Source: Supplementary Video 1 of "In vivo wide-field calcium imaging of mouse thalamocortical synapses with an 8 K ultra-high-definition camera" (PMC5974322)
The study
The authors combine a spinning-disk one-photon confocal unit with a variable zoom microscope and different cameras, and test how well the system records neural activity over about 1 mm of cortex in living, head-restrained mice.

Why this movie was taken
It belongs to the tests on neuronal cell bodies, made with a monochrome EM-CCD camera (1024 × 1024 pixels) before the 8 K camera was used. Neurons of layer 2/3 in the motor cortex of a C57BL/6 male mouse express the red calcium sensor R-CaMP1.07 (brighter when calcium rises), delivered by AAV under the synapsin promoter at several sites and viewed through a glass cranial window. Single greyscale panel, one focal plane 120 µm below the cortical surface; field 1080 × 1080 µm. Acquired at 20 fps and averaged over 10 frames, so each movie frame covers about 0.5 s; plays at 10× true speed. No clock or scale bar is visible in the frames supplied.

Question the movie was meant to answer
Can calcium signals from individual layer 2/3 cell bodies be followed at this depth over the whole field, and how do they vary over time and between cells?

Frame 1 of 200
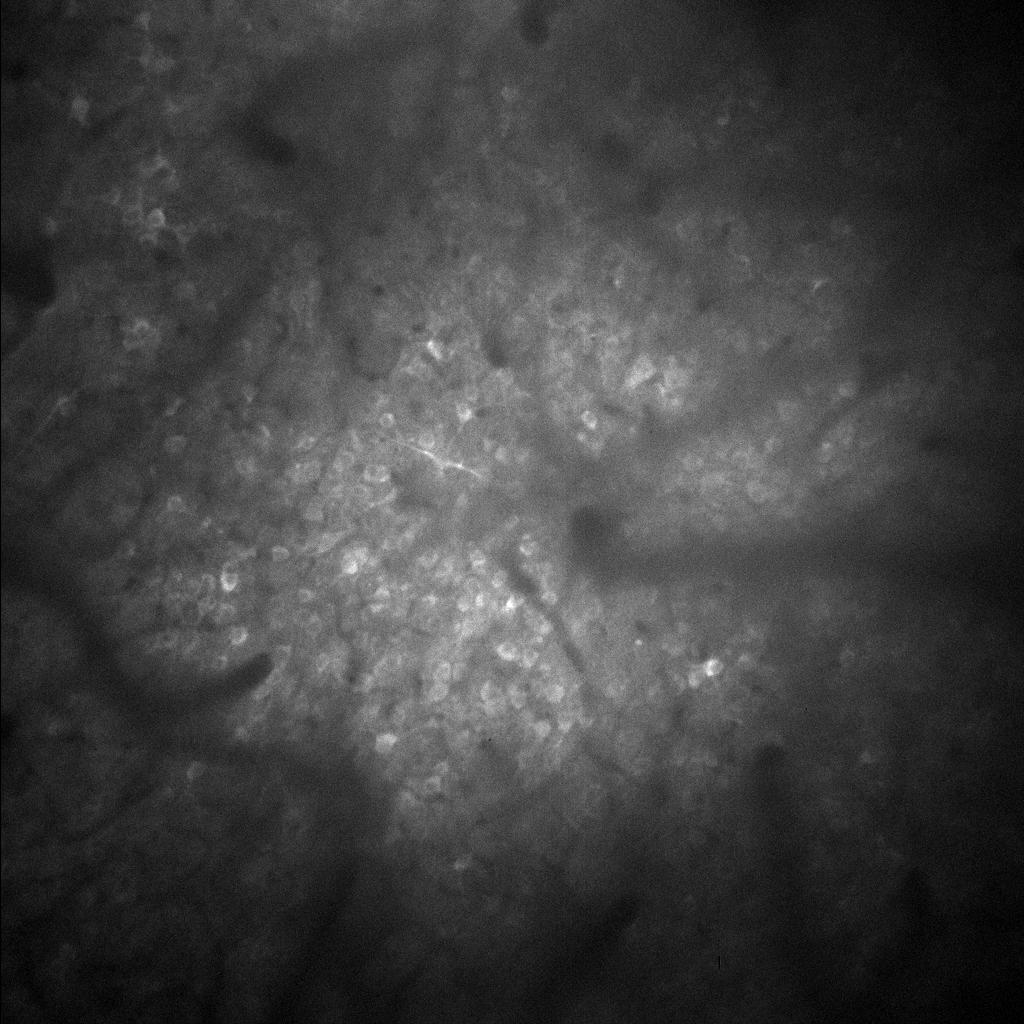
Upper layer 2/3 of the motor cortex is a mixed network in which excitatory pyramidal cells and inhibitory interneurons integrate input from other cortical areas and the thalamus, then pass it on within cortex, notably to layer 5. When one of these neurons fires, voltage-gated channels admit calcium into its soma. R-CaMP1.07 binds that calcium and brightens, then dims over a fraction of a second to seconds as pumps and buffers clear it, so at 0.5 s per frame the sensor reports bursts or summed firing better than single spikes. The synapsin promoter restricts the sensor to neurons but does not separate the two classes.

Many somata, densest in the central and lower-central tissue, appear as rings with dim centres, as expected if the sensor fills cytoplasm and is largely excluded from nuclei. The haze between them is probably neuropil plus out-of-focus neurons, and one thin, bright process is probably a dendrite. Blood vessels carry no sensor and absorb light, so they run as dark bands and shade the neurons beneath them.

A few somata, including a close pair beside dimmer neighbours, stand out, but one frame cannot separate high calcium from strong expression, which multi-site AAV injection makes uneven. The coming frames test which cells rise and fall, and whether they do so together.

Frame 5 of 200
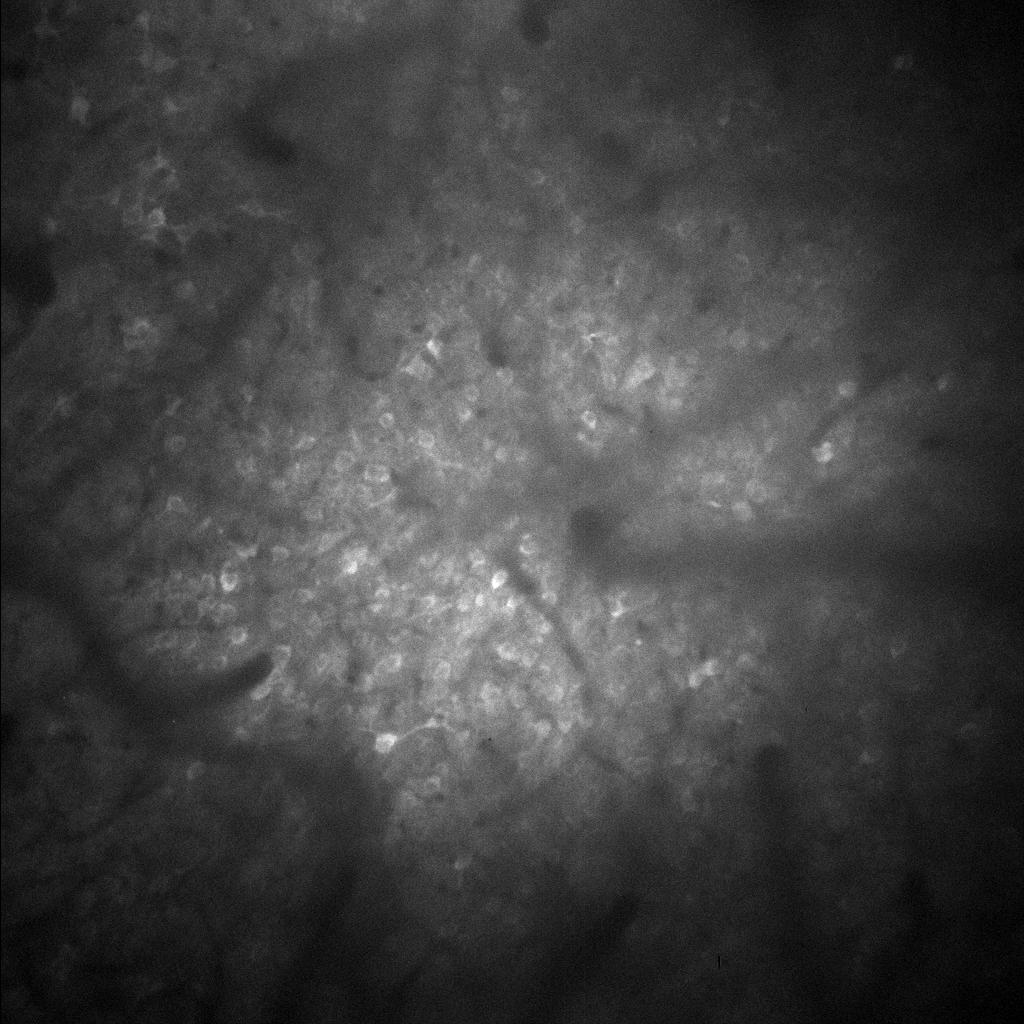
The network begins to recruit: over these 2 s activity passes from a few early cells to a widening, scattered set. The bright dendrite fades steadily and almost merges into the neuropil, and the brighter soma of the close pair loses more than half its signal. Much of their initial brightness was therefore elevated calcium, now being cleared, rather than strong expression alone.

Most of the recruitment comes in the last 1 s, when the number of sites above their own baseline rises from about 30 to almost 60. A soma beside the slender central vessel brightens abruptly within the last 0.5 s, as expected if it fired a burst, while another, near the oblique vessel at the lateral edge of the labelled patch, only begins to rise. Below the dense cluster, an already visible soma brightens as its attached dendrite emerges; back-propagating spikes probably admit calcium along that dendrite, though frames this long cannot show where the signal began. The haze between cells also gains about 3%, as expected if neuropil is activated with them, although a small change in illumination would look similar. The tissue stays in register and many somata hold steady beside risers, which argues against a focus shift. Whether the active cells share inputs remains open.

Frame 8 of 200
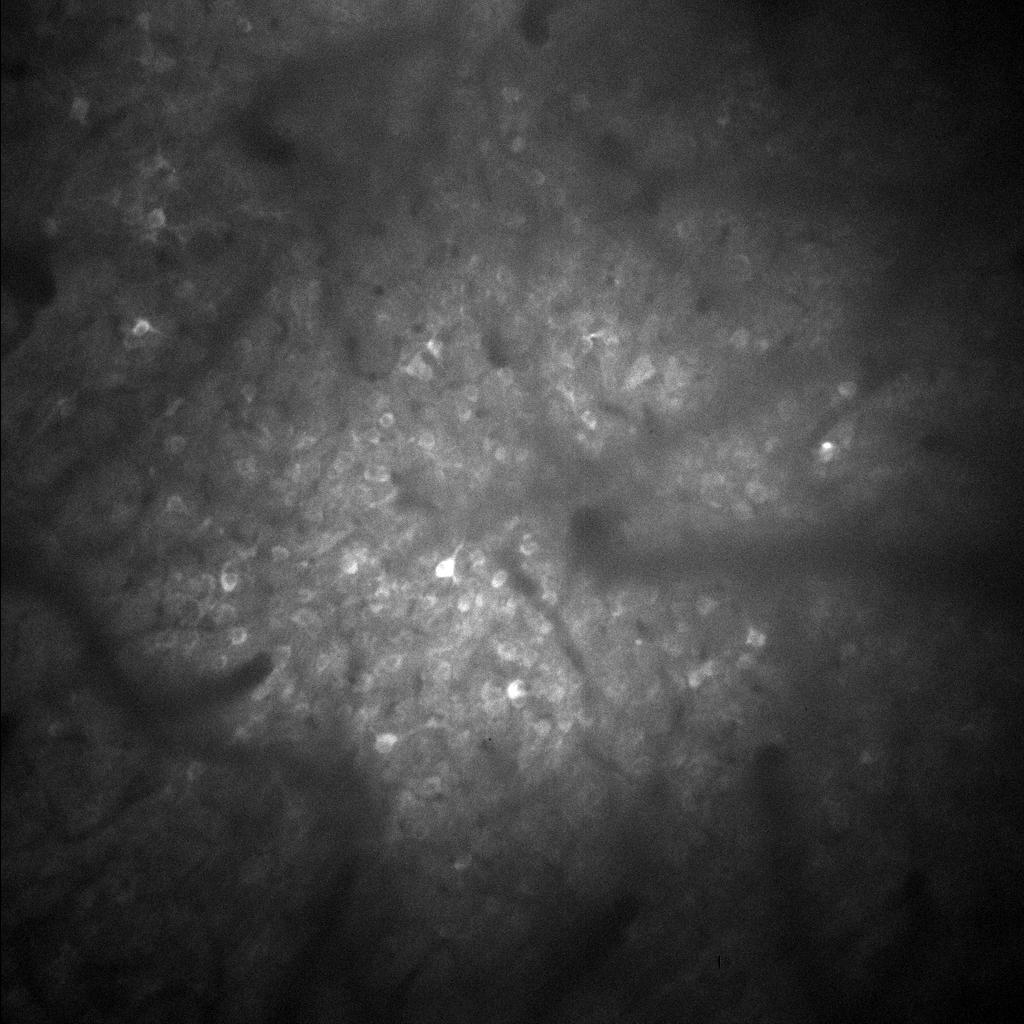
A wide, scattered set of neurons loads with calcium within about 2 s, so the recruitment that began just before now amounts to a near-coordinated episode. Over 40 sites up to about 1 mm apart, somata and some processes, rise between 1.5 and 3.5 s of the movie, more than independent timing would give, and the count of active sites peaks at about 3 s and is already falling at the end. The haze peaks with them. Onset order bears no relation to position, so a travelling wave is unlikely and shared input is the simpler explanation, although its source is not shown.

Within the episode cells still differ. The soma near the oblique lateral vessel jumps first and stays bright for about a second, probably because repeated spikes keep calcium entering as fast as it is cleared. Two cells in the dense cluster, roughly 150 µm apart, follow. One climbs over two successive frames and lights its short process, and a soma about 400 µm away brightens with its processes only in the last 0.5 s. The strongest riser first looks ring-like, then solid, probably because out-of-focus cytoplasm and display saturation mask its nucleus.

Meanwhile the soma beside the slender vessel dims, and the lower neuron's dendrite fades more than its soma, perhaps because thin processes, with more membrane per volume, clear calcium faster.

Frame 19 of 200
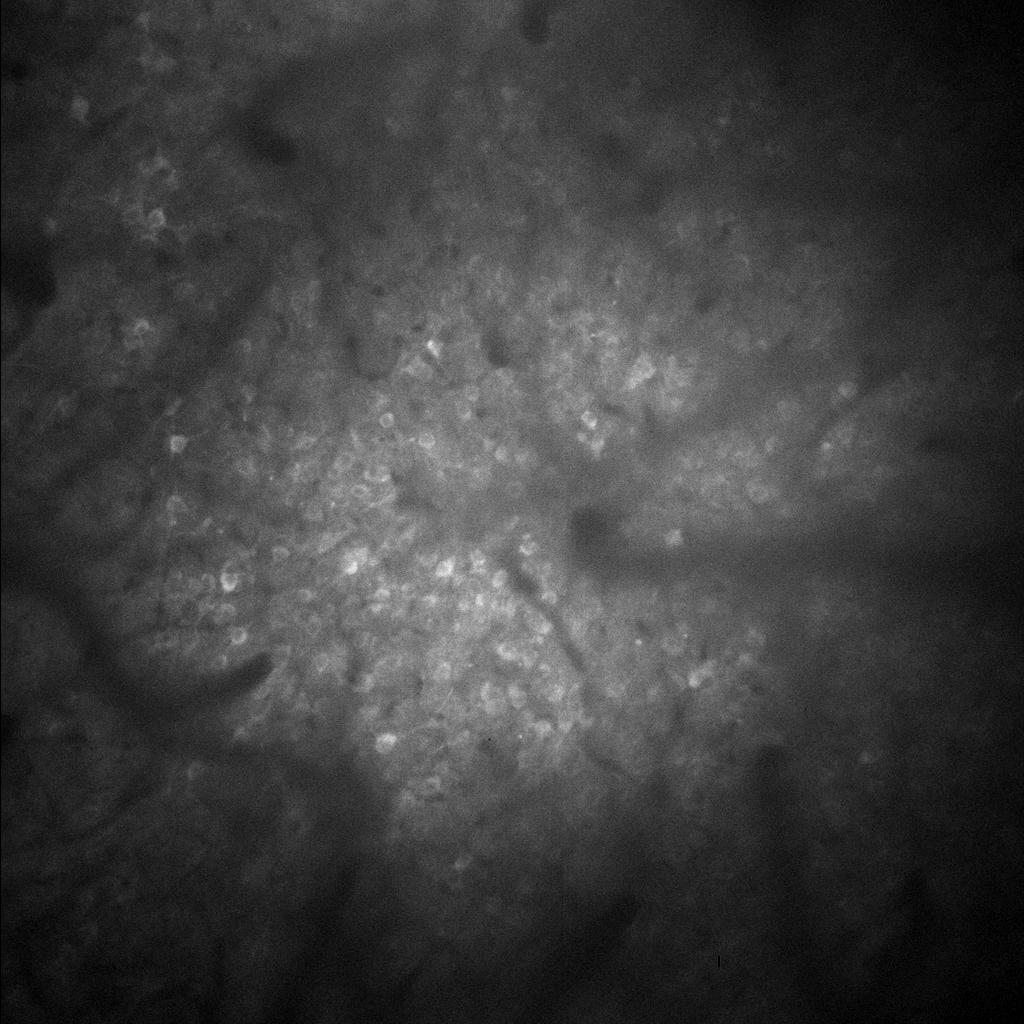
The episode ends as most of its neurons clear their calcium over these 5.5 s, and firing becomes sparse, with only a few new cells joining. Recovery differs between cells. The soma near the oblique lateral vessel is largely back to neighbouring levels within about 3 s, whereas the two strong risers in the dense cluster hold near their peaks for about 2 s, fall to half by roughly 4 s and still keep a quarter to a third of their signal at the end. In mouse layer 2/3 the sensor's single-spike signal decays with a time constant near 0.3 s (PMC5480891), so further spikes probably prolong these signals, though a large calcium load could also slow the decay. The strongest riser's dim centre returns as it fades, supporting the earlier view that its nucleus was masked rather than filled with sensor.

The distant soma and its processes peak about 1 s in, then fade together. A branched process, probably a dendrite, brightens again at about the same time and fades within 3 s, and a soma above the curved vessel flares at 2 s. By the end, two widely separated somata, one beside the broad vessel, have newly brightened. These late, staggered onsets look like separate bursts, although common input cannot be excluded.

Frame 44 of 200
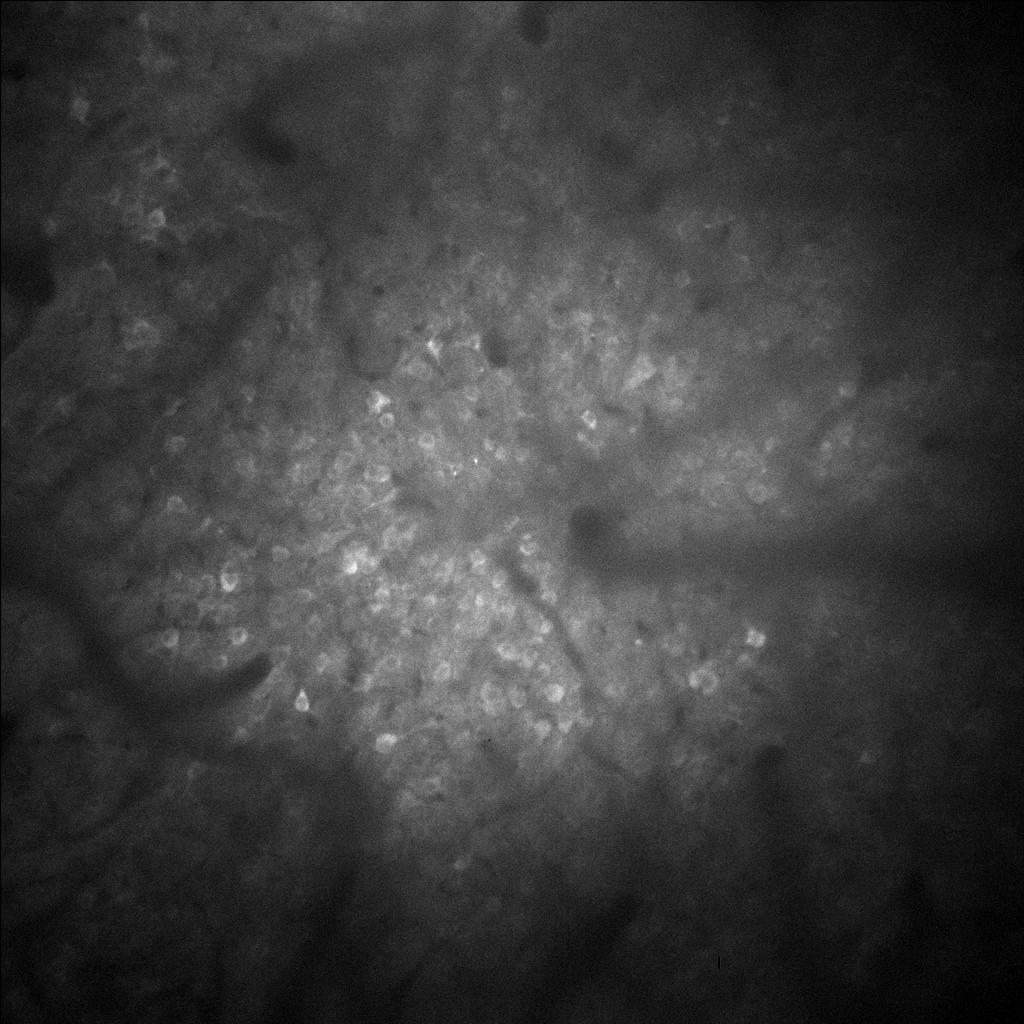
After a quiet start, another scattered set of neurons loads with calcium almost together about 3 s into these 12.5 s. A star-shaped soma lights with several dendrites, and within about 1 s cells above it, beside the lateral edge and along the lower edge of the cluster brighten too, some over 600 µm away. About 26 sites rise with no ordering across the tissue, so shared input is again likelier than local spread. The set is smaller than the first, and most of it fades within about 2 s.

Activity then passes to scattered cells, and how long each stays loaded differs widely. About 4 s in, a soma lights together with a long thin process, probably a dendrite, and both largely fade within 2 s, as expected after a brief burst. By contrast, a soma at the lower end of the slender vessel brightens at 6 s, stays near its peak from 6.5 to 8 s and is still above baseline at the end, so repeated spiking probably kept calcium entering.

Near 10 s, a soma beside the curved vessel peaks and fades. Over the next 2 s, a triangular soma in the upper cluster, a teardrop-shaped soma and others hundreds of micrometres apart brighten, with no front between them. In the close pair, the soma that dimmed early stays near baseline while its partner flashes near 11 s.

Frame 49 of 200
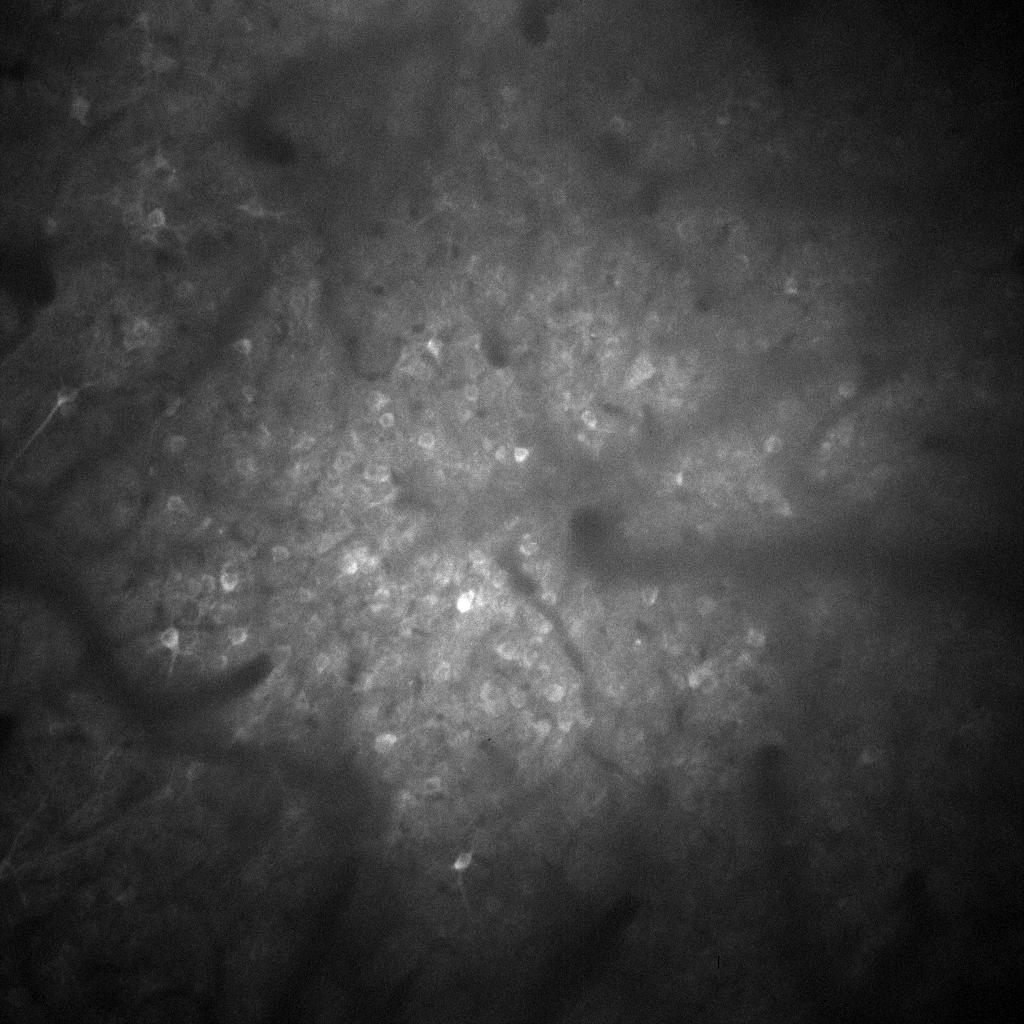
A scattered subset of neurons again loads with calcium almost together, the third such recruitment in about 24 s and smaller than the first. For the first 1.5 s activity stays low: the teardrop-shaped soma fades, and a soma with branching processes near the oblique vessel flares and then dims. One soma beside the slender vessel is already rising after 0.5 s, so it leads the others. About 2 s in, a spindle-shaped soma below the patch lights up with its processes, and a long dendrite at the lateral margin begins to show.

Within the last 0.5 s, more than ten sites rise, including a soma above the slender vessel, one near the curved vessel with its process and one at the lateral edge of the patch, while the early soma beside the slender vessel climbs further and becomes very bright. The risers span more than 700 µm with no front between them, so shared synaptic input, perhaps linked to movement or arousal, is more likely than local spread. Thin dendrites also emerge in the dim lower-lateral tissue. Most somata and vessels look unchanged, so a focus shift cannot easily explain this.

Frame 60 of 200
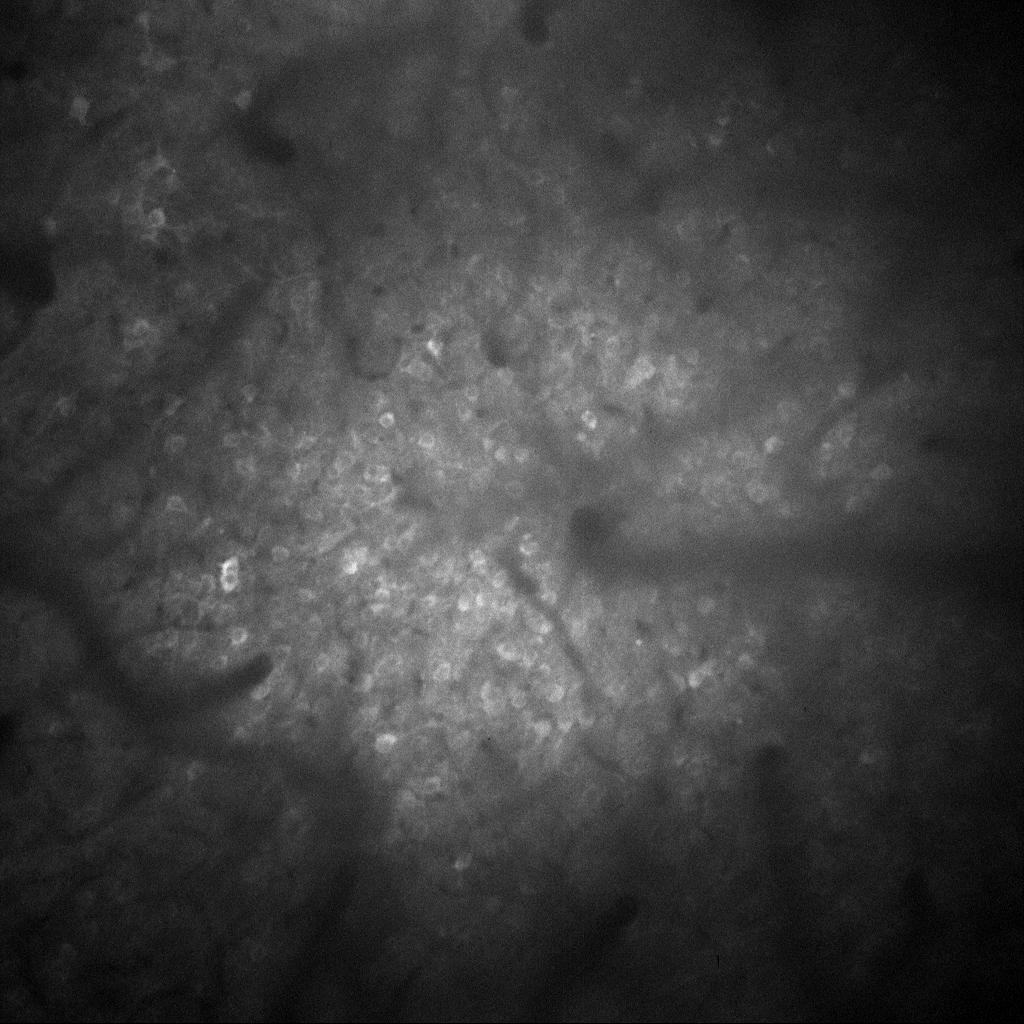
The near-coordinated firing does not last: recruitment continues for about 1.5 s, then most of the neurons that rose together clear their calcium and activity becomes sparse and staggered again. This fits a brief shared input better than a lasting rise in network excitability, though the frames cannot identify its source. Clearance differs between cells. The soma near the curved vessel loses its signal and process early, and a bright central soma falls close to its neighbours' level in about 2 s. The brightest one, beside the slender vessel, is still high at 3.5 s before it dims, so further spikes or a larger calcium load probably prolong its signal. The lateral and lower dendrites also fade.

Meanwhile another soma, in the side patch, flares within 1 s and declines over the next 4 s. Short, thin processes, probably dendrites, light briefly around 3 s. At the end, an already visible soma above the curved vessel brightens sharply around a dim centre, while its neighbours stay steady.

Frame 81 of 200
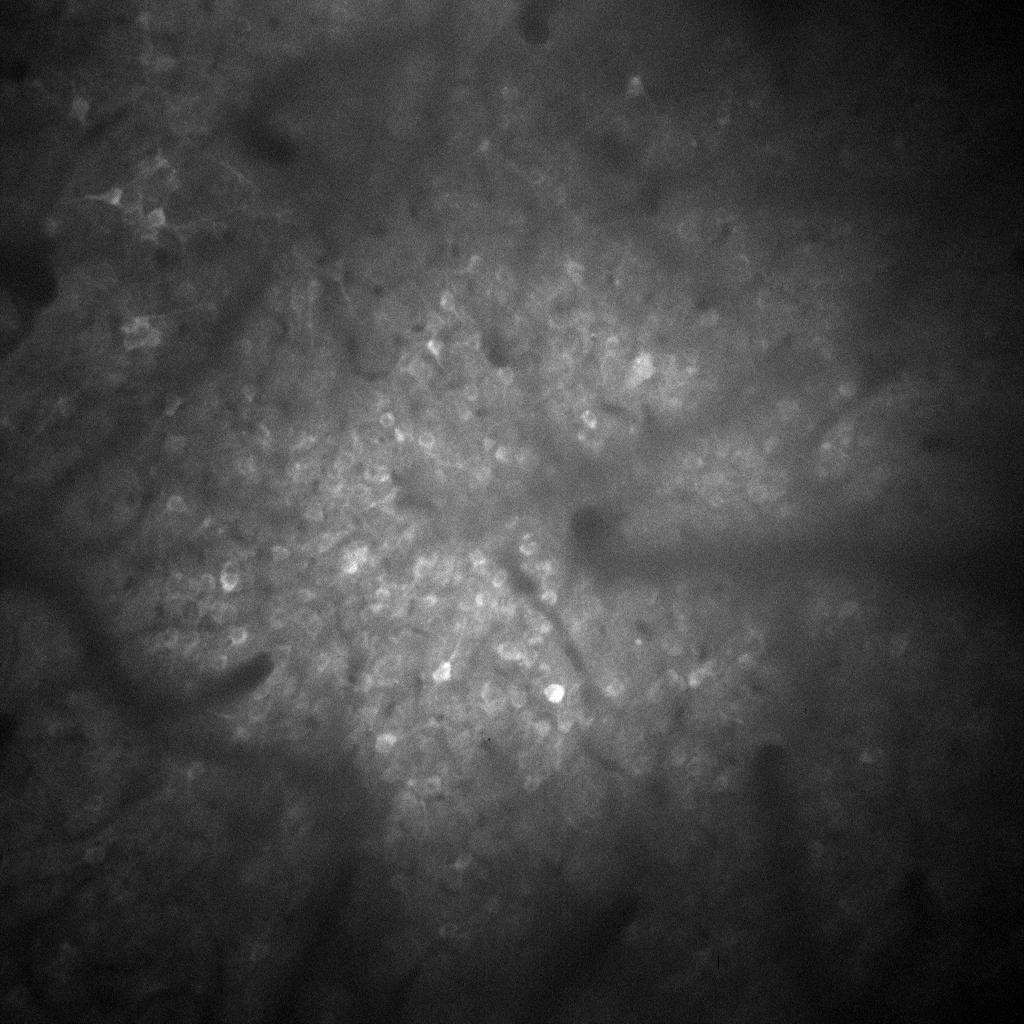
Recruitment builds again over the last 2 s of this 10.5 s stretch, after a long spell of sparse, staggered firing. Through that spell about 20 to 30 sites are active at a time. The soma above the curved vessel slowly clears its calcium, back to a modestly bright ring. An elongated soma in the upper cluster peaks at about 1.5 s and largely fades in the next 2 s, a soma beyond the slender vessel flares at 2 s, and a central soma peaks near 3 s and fades over the next few seconds.

Within the last 2 s, scattered neurons up to about 700 µm apart load in turn, and the number of active sites more than doubles. The soma near the lower end of the slender vessel was already brightening and now looks solid, its nucleus probably masked by saturation. A nearby soma lights with a long process, probably a dendrite carrying back-propagating spikes. Distant somata, one with branching processes, rise too. The onsets are spread over the 2 s rather than locked to one moment, so this is a gradual build-up and looser than the earlier episodes. Many somata hold steady beside the risers, which argues against a focus shift. A common input, perhaps linked to movement or arousal, could drive it, but behaviour is not shown.

